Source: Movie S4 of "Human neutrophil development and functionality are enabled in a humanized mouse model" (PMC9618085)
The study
The authors engraft human CD34+ blood stem and progenitor cells into immune-deficient mice in which mouse G-CSF is replaced by human G-CSF and the mouse G-CSF receptor is deleted (MISTRGGR), and test the human neutrophils that form.

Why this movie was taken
It is one of two control movies (S3-4) for an ex vivo chemotaxis assay. The cells are human neutrophils from fresh human bone marrow, not from mice, isolated by positive selection; Movies S1-2 show the cells from MISTRGGR mice. They are in an EZ-TAXIScan chamber at 37 °C. About 10,000 cells were loaded into the lower reservoir and 1 µL of 1 µM IL-8, a chemoattractant, into the upper one. No fluorescent marker is described. Single panel. Images were taken every 30 s for 20 min (41 frames fit this); no clock or scale bar is visible. The file was matched to the legend by its number.

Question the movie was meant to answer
How do these control neutrophils behave when IL-8 is placed on the opposite side of the chamber: do they move, in which direction and how fast?

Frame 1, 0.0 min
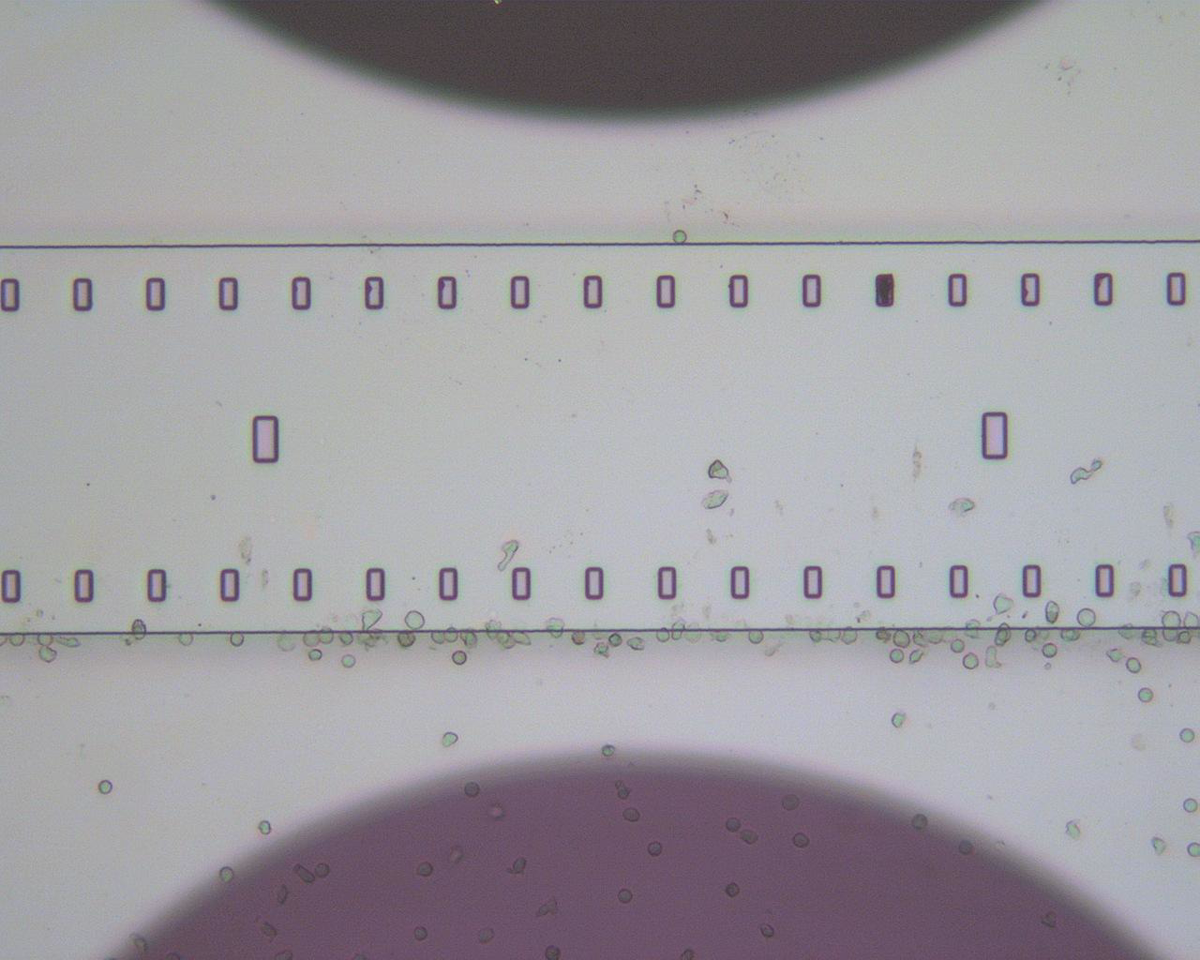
Human neutrophils from fresh marrow are lined up to test whether they can read an IL-8 gradient and crawl up it. They sit beside a shallow terrace, whose posts hold the narrow gap open, between their own reservoir and the IL-8 reservoir opposite. IL-8 diffusing across should be steepest over this terrace. In neutrophils generally, IL-8 binds CXCR1 and CXCR2, whose Gi signalling drives Rac and actin assembly at a leading front, while RhoA and myosin contract the rear; a cell compares receptor occupancy along its length to steer. The control asks whether these marrow cells polarize, which way they go and how fast.

At this moment most neutrophils are still unpolarized: they are round and crowded along the terrace edge nearest their reservoir, with others scattered behind it. A few cells already lie within the terrace, and some of these are elongated or irregular, one drawn out into a thin, bent body, so an actin-driven shape change has probably begun in them. They may have sensed early IL-8, been primed by isolation, or been carried in during loading; a single frame cannot separate these or show direction. The unlabelled cells show only outline and refractility, so receptor signalling is inferred. One round cell lies at the far edge, with no visible history.

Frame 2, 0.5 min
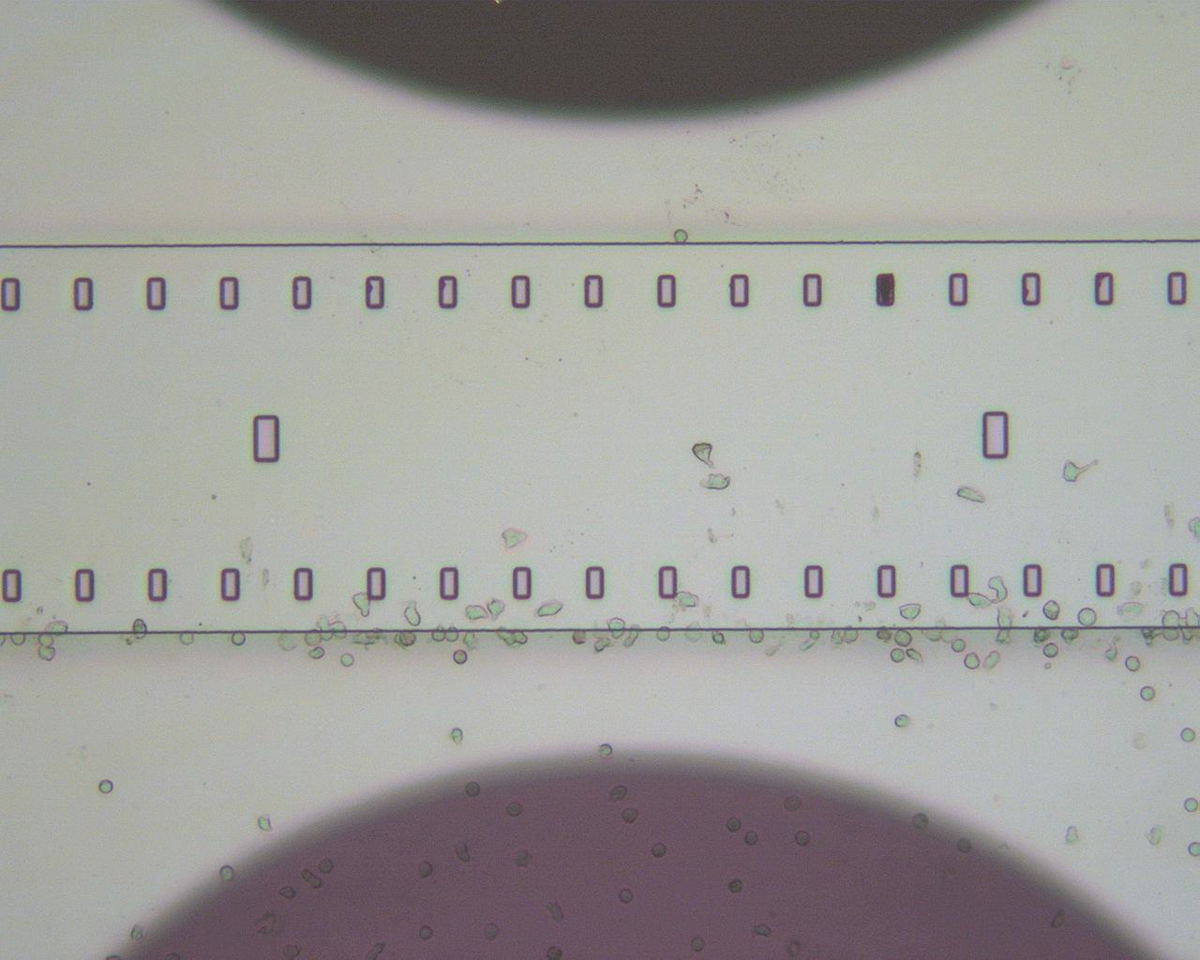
The neutrophils at the front are now crawling, and most of the ones I can follow are heading up toward the IL-8 side. Several at the terrace edge have squeezed into the gap beneath the first row of posts, turning from round to flattened, irregular shapes. Spreading like this probably reflects Rac-driven actin pushing out a lamellipod in the thin space. Four cells already on the terrace each advanced roughly one cell diameter, about 20 µm/min if a neutrophil is about 10 µm wide. Flow is an unlikely carrier, because a round cell just inside the edge stayed put while its neighbours moved.

Steering is not yet uniform. The thin, bent cell has gathered into a broad body with a narrow tail pointing partly toward IL-8, and its body shifted sideways, so it is polarized but not climbing. The tail is probably a uropod detaching slowly by myosin contraction. Many cells along the edge remain round, perhaps not yet stimulated or unable to respond.

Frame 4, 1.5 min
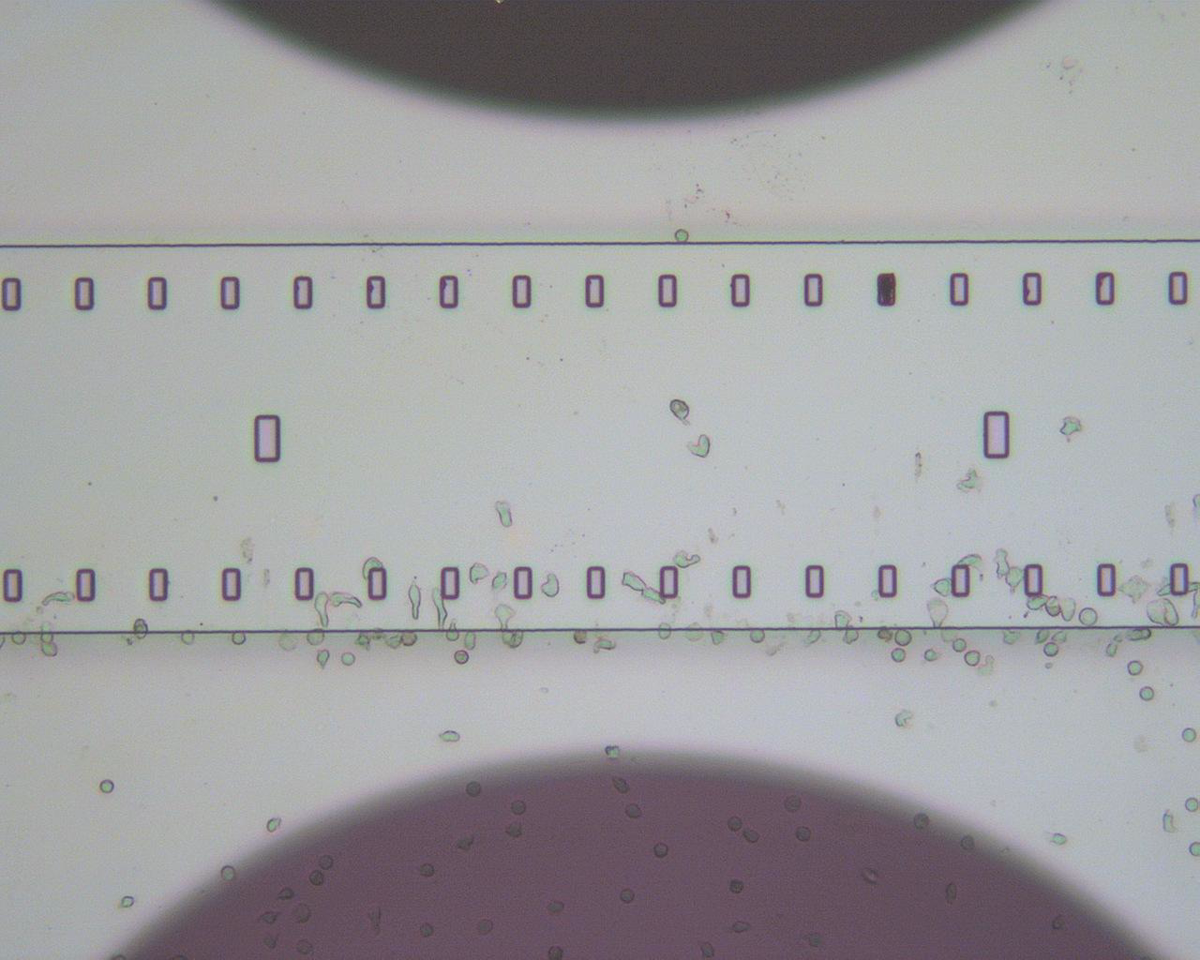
The neutrophils are settling into directed crawling: the leaders on the terrace climbed steadily, about three cell diameters in one minute, or roughly 30 µm/min if a cell is 10 µm wide. The cell that had been polarized but moving sideways lost its tail, turned and now climbs at a similar pace. Its front has probably been rebuilt on the IL-8 side as Gi signalling redirected actin assembly. Steering still varies: a neighbour lying crosswise reshaped itself but advanced only about one diameter.

More cells have entered the gap and reached the first posts. Several are stretched along the gradient, as expected if the front advances before the rear retracts.

Behind the edge, a few round cells have become irregular without clear progress. They may be responding to IL-8, to signals from neighbours such as LTB4, or to priming. Many others stay round, including one inside the edge and the one at the far edge, which still argues against bulk flow.

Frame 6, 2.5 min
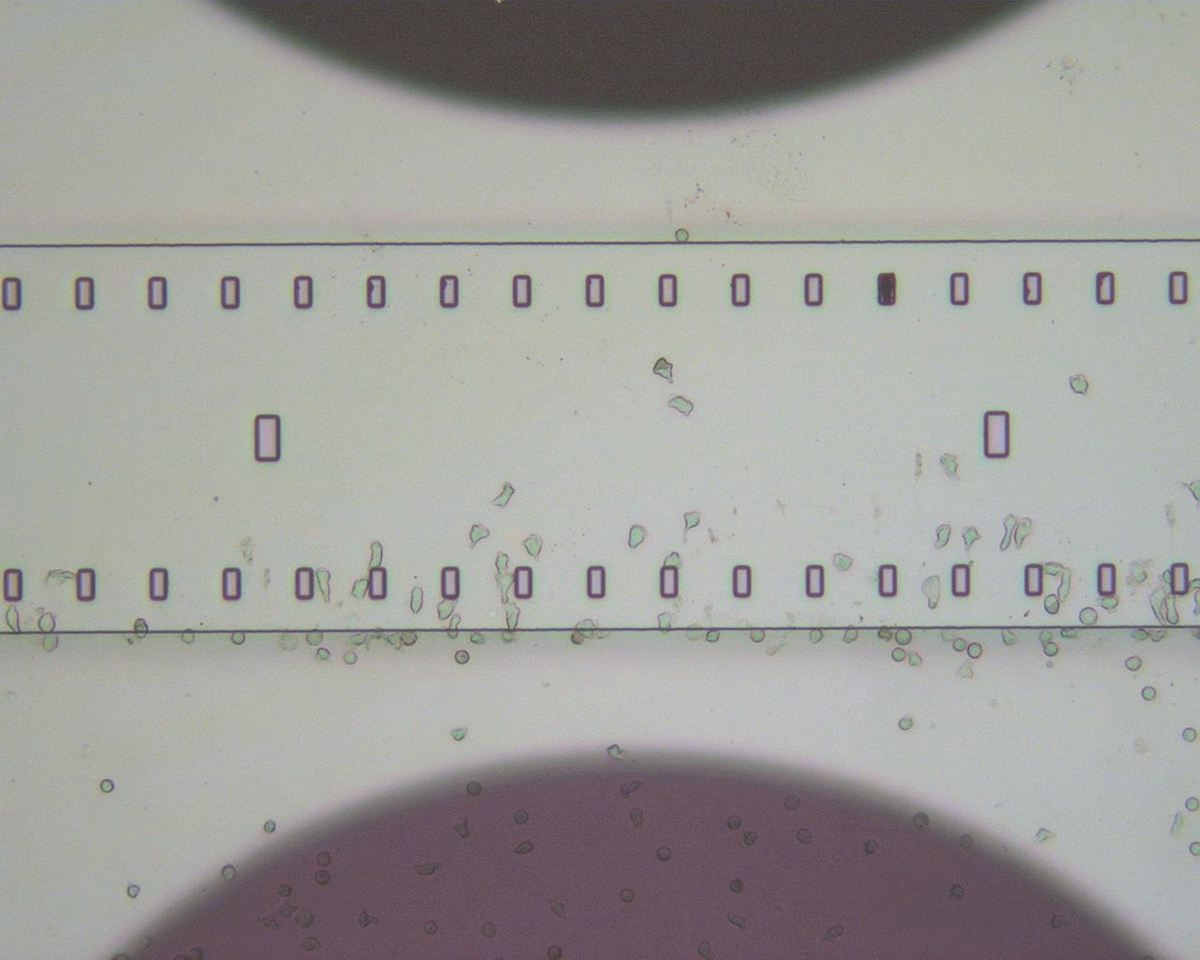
A second group of neutrophils has joined the climb: at least eight have cleared the first posts, and those I can follow advanced about three cell diameters in this minute, matching the leaders. Early and late starters therefore seem to share a similar motor and differ mainly in when they polarized or reached the gap. The leaders kept their pace and are now past the middle of the terrace. If it is the usual 260 µm wide, they make just under 30 µm/min, which supports the earlier estimate.

Steering remains imperfect. One cell swung crosswise, then tilted back toward IL-8, gaining only about half the usual distance; its front was probably competing with a lateral protrusion. Another climbed in a compact shape, so an elongated outline is not needed for progress.

Behind the edge, an irregular cell rounded up almost in place, so polarization can be lost there, perhaps where the IL-8 gradient is weak. Round cells at both edges remain still.

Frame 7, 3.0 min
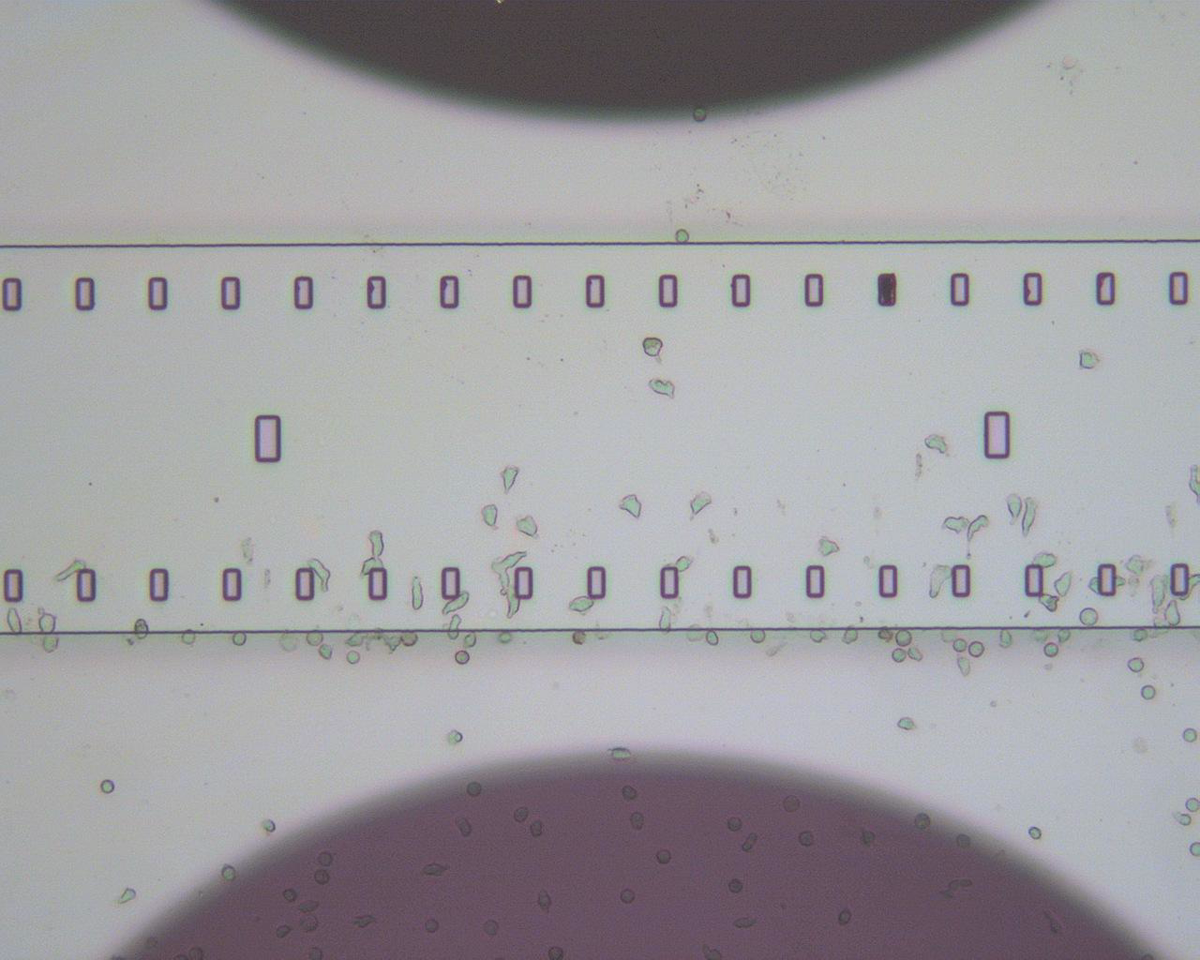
The leading neutrophils keep climbing toward IL-8 while making small steering errors. If the terrace is 260 µm wide, most followed cells gained about 8 to 20 µm in this half-minute, so speed varies more than the earlier uniform pace suggested. Leaders and followers veer sideways in different directions, which fits each cell correcting its own front and argues against a shared current.

Two followers past the first posts slowed to about 7 to 9 µm each: one swung crosswise, while its neighbour trails a thin strand ending in a small knob, probably a uropod or retraction fibre that adhesion still holds. A nearby pair advanced side by side by about 15 to 19 µm, so close contact need not slow crawling.

Behind the edge, cells exchange round and irregular shapes almost in place, consistent with weak directional cues or priming.

A round cell has appeared at the IL-8 reservoir's rim. No followed cell has reached the far posts, so it probably drifted there and should not count as a migrant.

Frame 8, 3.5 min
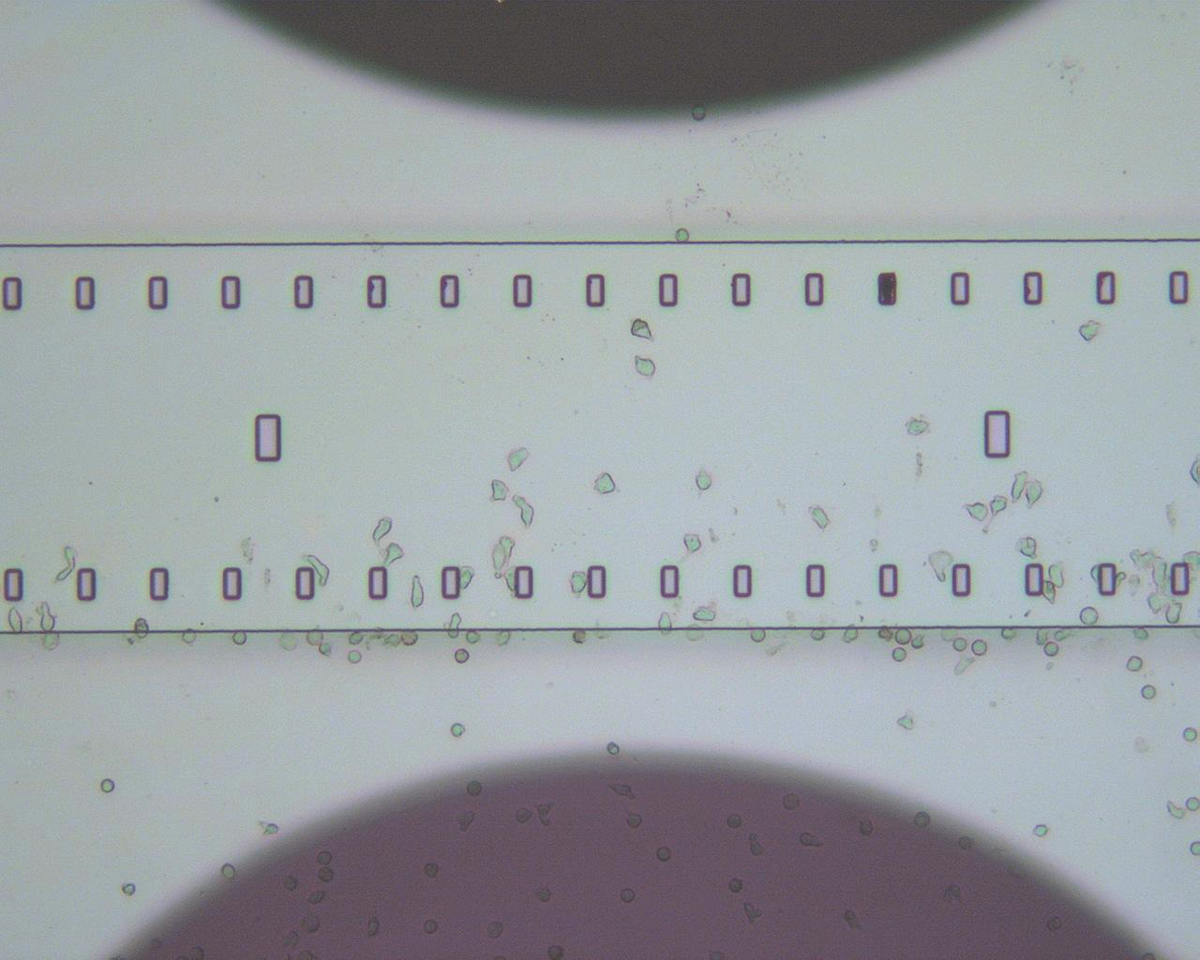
The neutrophils are correcting steering errors while keeping up the climb. Of the two slowed followers, the crosswise cell turned an angular front partly toward IL-8 but still gained only about 9 µm, while its neighbour sped up to about 14 µm. The neighbour's strand kept much the same length, about 11 µm, but its knobbed tip was pulled along with the cell. This fits a uropod that grips weakly and is being dragged, probably by myosin-driven contraction, rather than one fully released.

Most followed cells on the terrace gained 10 to 20 µm in this half-minute. Some leaders drifted to one side and followers to the other, again fitting individual correction over flow. The foremost two are about 15 µm short of the far posts, with a third roughly 40 µm short. Near the first posts, one thinly spread cell shows a broad front toward IL-8 and a tapered rear, as expected of a Rac-driven lamellipod.

Recruitment continues: a round cell at the edge has apparently flattened and entered the gap. Behind the edge, an elongated cell at the reservoir rim rounded up almost in place, so polarity there remains reversible.

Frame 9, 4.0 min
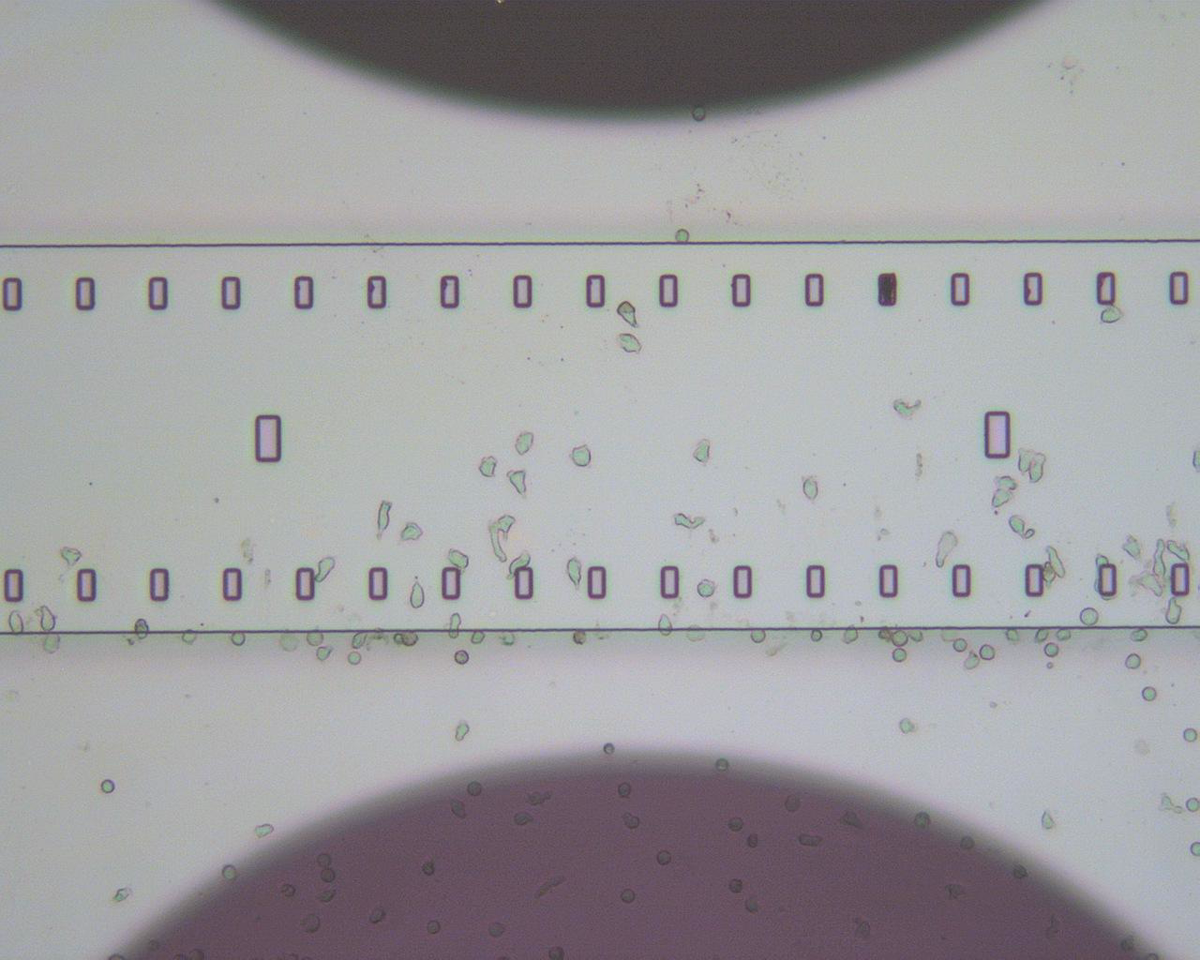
The fastest neutrophils are completing the crossing: one leader has touched the base of a far post, and another is almost level with the foot of that row. Both are still short of the IL-8 edge. Most followed cells beyond the first posts gained 10 to 20 µm, so the pace has not risen as they near the source.

Fronts keep being rebuilt on the way. Two cells that were compact bent crosswise yet still climbed about 12 to 15 µm, probably because competing protrusions formed while Gi signalling kept favouring the IL-8 side. A flattened cell near the edge rounded up while climbing about 17 µm, so a round outline alone does not mean inactivity. The two cells that had slowed now climb one behind the other, and the knob of the trailing strand lies only about 6 µm behind the rear one, so its uropod has been largely pulled in. Another cell trails a curled tail, probably a uropod not yet retracted.

Behind the edge, some round cells became elongated or irregular with little net movement, so polarization there still lacks consistent direction.

